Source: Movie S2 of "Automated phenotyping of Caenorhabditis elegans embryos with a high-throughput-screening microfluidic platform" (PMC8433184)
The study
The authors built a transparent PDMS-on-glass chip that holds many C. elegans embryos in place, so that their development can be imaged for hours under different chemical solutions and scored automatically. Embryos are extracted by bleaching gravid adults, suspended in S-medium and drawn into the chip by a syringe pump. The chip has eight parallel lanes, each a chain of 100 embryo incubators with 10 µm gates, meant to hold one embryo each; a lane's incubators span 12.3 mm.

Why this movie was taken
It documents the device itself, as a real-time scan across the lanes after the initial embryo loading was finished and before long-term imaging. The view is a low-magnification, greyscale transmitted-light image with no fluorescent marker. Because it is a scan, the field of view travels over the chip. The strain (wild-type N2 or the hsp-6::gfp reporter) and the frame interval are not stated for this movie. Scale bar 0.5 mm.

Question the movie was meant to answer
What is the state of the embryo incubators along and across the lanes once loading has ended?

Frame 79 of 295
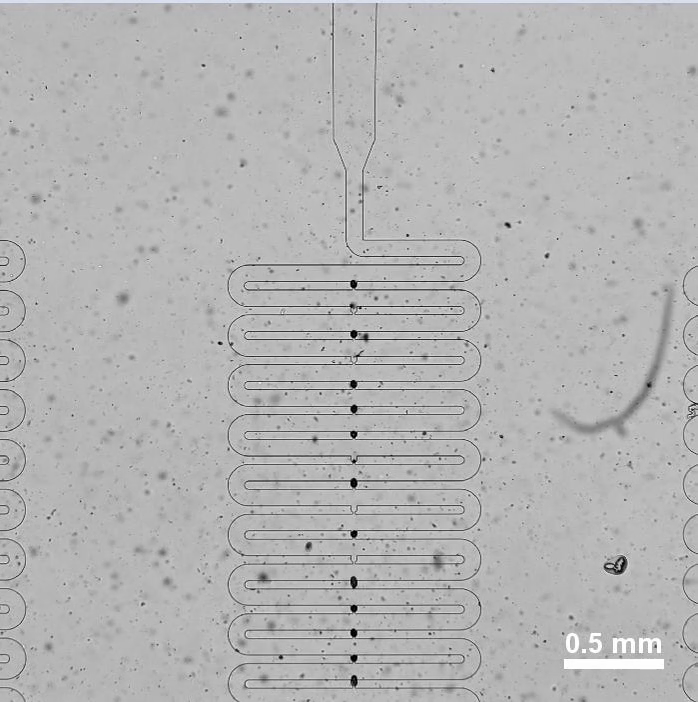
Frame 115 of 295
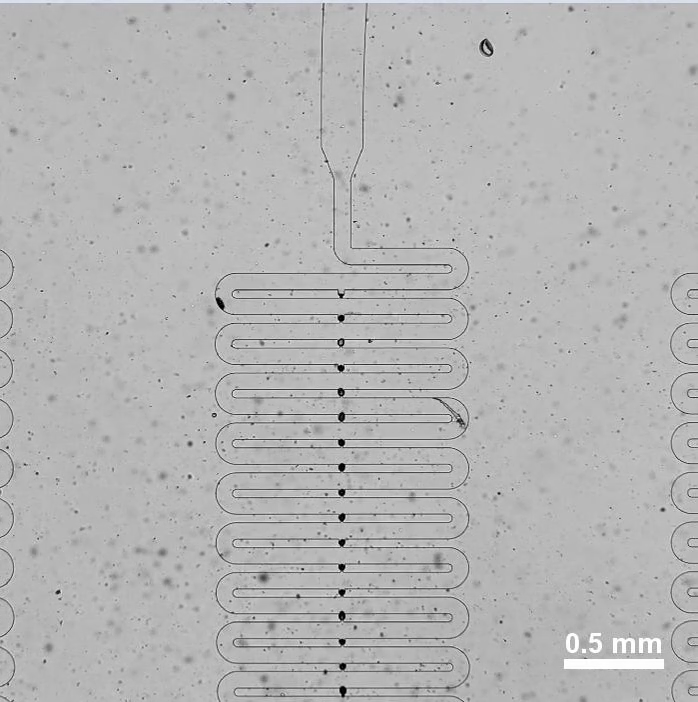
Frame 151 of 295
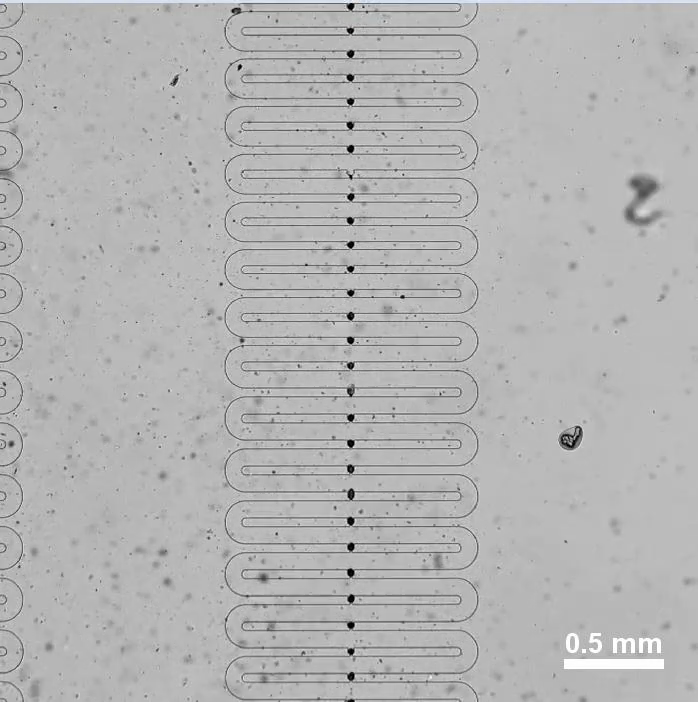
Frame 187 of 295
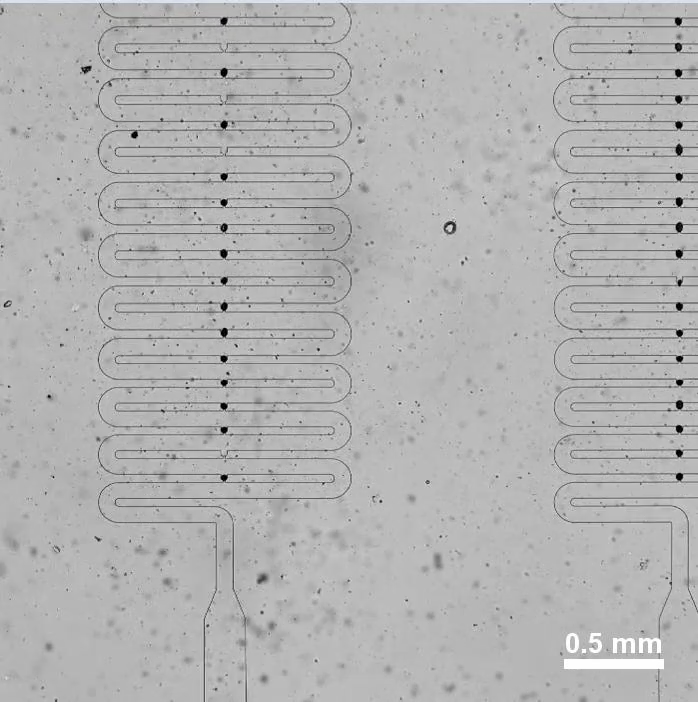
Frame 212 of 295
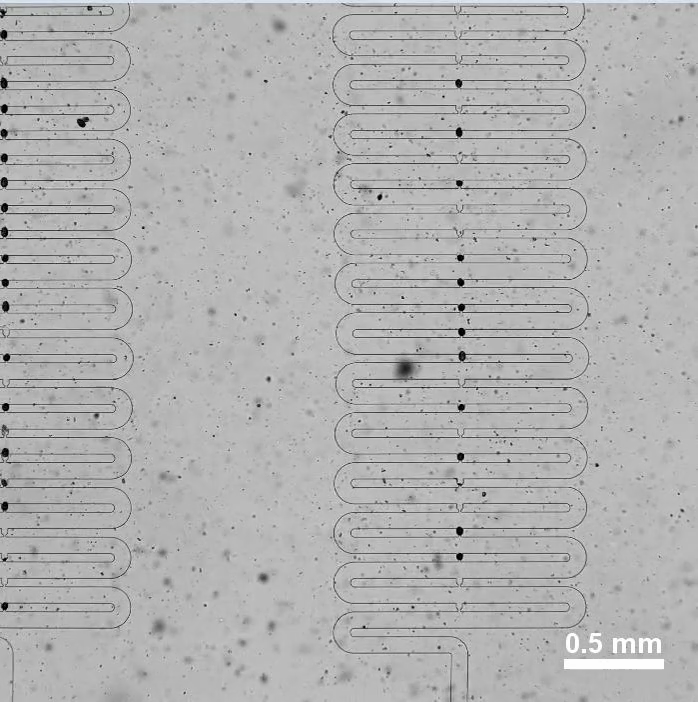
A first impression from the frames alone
Filled and empty incubators alternate over long stretches, and the favoured side can switch within a lane. Seen: all nine odd-numbered visible pockets of the fifth-lane inlet are filled, while five even ones lack an embryo. The fourth-lane outlet shows a similar bias, and the fifth-lane outlet switches side between two stretches. Three of four gaps in the seventh-lane outlet alternate with filled pockets. Established: particles in low-Reynolds flow tend to stay on their streamlines. Inference: because successive pockets open on opposite sides of a travelling embryo, wall-following embryos could meet only every second pocket. A clump or stuck embryo might push later ones across and cause the switch. Sparse supply alone would not predict alternation, although chance runs must be excluded.

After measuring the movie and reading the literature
Traps sometimes fill every other one while loading
In a chip that traps worm embryos along a winding channel, 2 of 10 testable stretches were filled in an every-second pattern, and one loading front in a second movie showed it before the gaps filled; why is untested, and most embryos seen in flight were not hugging a wall.

Tests that are missing or went against the idea come first. No single embryo could be followed through several loops, so wall memory was tested only on snapshots. Both lanes shown in full alternate no more than shuffled data (lane 1 p=0.20, lane 8 p=0.81). The stitched supplementary image could not be opened.

Embryos enter from the top of the image into a serpentine whose cross-walls each carry one pocket facing the entry. For a travelling embryo successive pockets lie on opposite hands. The first reader saw filled and empty pockets alternate and proposed that embryos follow one wall.

The pattern is there in places. At the fifth-lane entry nine of nine odd pockets and three of eight even ones are filled (p=0.009), and all four gaps at the seventh-lane exit share one parity. These are the 2 of 10 testable windows that pass alone; pooled, the excess is modest (p=0.015). The change of side in the fifth-lane exit, between pockets 83 and 86, is visible, but that window does not beat shuffling (p=0.20).

The loading movie shows one way such runs can arise. Its filling front moves from entry to exit. Around frame 505, pockets 28-46 have ten of ten even and two of nine odd ones filled (p=0.0007, chosen after looking); three other front windows are not significant (p=0.40, 0.08, 0.45). Six of the seven skipped pockets fill within about 100 frames, the last after frame 1123. That the runs in the scan movie are fronts stopped midway is inference; later embryo loss is not excluded.

Wall-following is not supported. Seventy-three moving streaks lie a median 7 um from the midline of an 80 um channel, and on average lie on opposite sides of it before and after the pocket. Handedness agrees in 24 of 46 same-frame pairs, and flight side matches the parity being filled in 51 of 100 pairings. Only two streaks fall within the clearest alternating episode, and both fit the first reader's idea; the detector may also miss embryos on a wall. A weak shared bias (p=0.075) therefore remains open.

An empty upstream gate was associated with capture in the next pocket (16/42 vs 15/84), but so were empty downstream neighbours, more strongly, as expected from a moving front. Coupling is unproven.

The paper text mentions debris and 84% occupancy, without spatial order. The nearest device, PMC6264106, fills an S-shaped trap chain in order; PMC9943735 shows lateral position deciding capture. What is new is a small loading detail of unknown cause.

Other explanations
1) Strict wall-following with parity memory (first reader), 0.1. For: opposite-hand pockets; one clean front; both frame-469 streaks fit. Against: near-midline flight, mean drift across the midline, 24/46 and 51/100. The decisive test, following single embryos through several loops, cannot be done with every third frame kept.
2) Weak side bias shared by embryos arriving together, 0.25. For: product test p=0.075; precisely timed fills at frames 298-316 (3, 7, 9, 11, 13) are 5/5 odd, at 430-472 (30, 32, 34) 3/3 even. Against: the same 24/46 and 51/100; fills at 601-610 are mixed.
3) Neighbour coupling (leak through an empty gate helps the next pocket), 0.25. For: capture 16/42 with empty upstream neighbour vs 15/84, OR 2.8, p=0.016; two upstream gives OR 0.97. Against: downstream neighbour OR 8.2 and two downstream OR 2.65, which front position alone would give; without the 598-610 burst p=0.28. No flow simulation was run.
4) Chance plus debris-blocked pockets, 0.3. For: both full lanes pass shuffling, 8/10 windows and 3/4 fronts are not significant, windows chosen by eye. Against: pooled p=0.015; S1 front p=0.0007.
5) Embryo loss after loading, 0.1. S1's entry end is full at frame 700; S2 lane 1, apparently the same chip lane from fixed marks (inference), has gaps there. They may be different loads.

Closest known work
Passages read, not whole papers:
PMC6264106, nearest: S-shaped loop with aligned traps; cells deflect to the trap side in each row and fill in order when trap flow exceeds bypass flow. Same: serpentine with in-line traps. Differs: our filling skips pockets. 
PMC9943735: spiral channel; objects near the outer wall are trapped, those near the inner wall bypass. Same: lateral position decides capture. Differs: no alternating pockets. 
PMC4423638: parent C. elegans embryo serpentine, progressive filling; no alternation in passages read. 
Seen as search openings only: PMC9416254, PMC4070438, PMC6851121 and others; none mentions every-second filling. 
Left as new: only the description of local every-second filling (2/10 windows, 1/4 fronts).

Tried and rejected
Whole-frame registration was ambiguous by one serpentine period; dust outside the lane was used instead. Averaged mosaics were smeared and not scored. First registration run gave no output. S1 pocket numbers away from the lane ends rest on chained registration and occupancy matching; parity was read directly from the wall geometry. Streak hits beyond 5 px were edge-line artefacts on the sheet viewed and were dropped, which could also hide true wall-huggers. Neighbour-coupling test failed its specificity check.

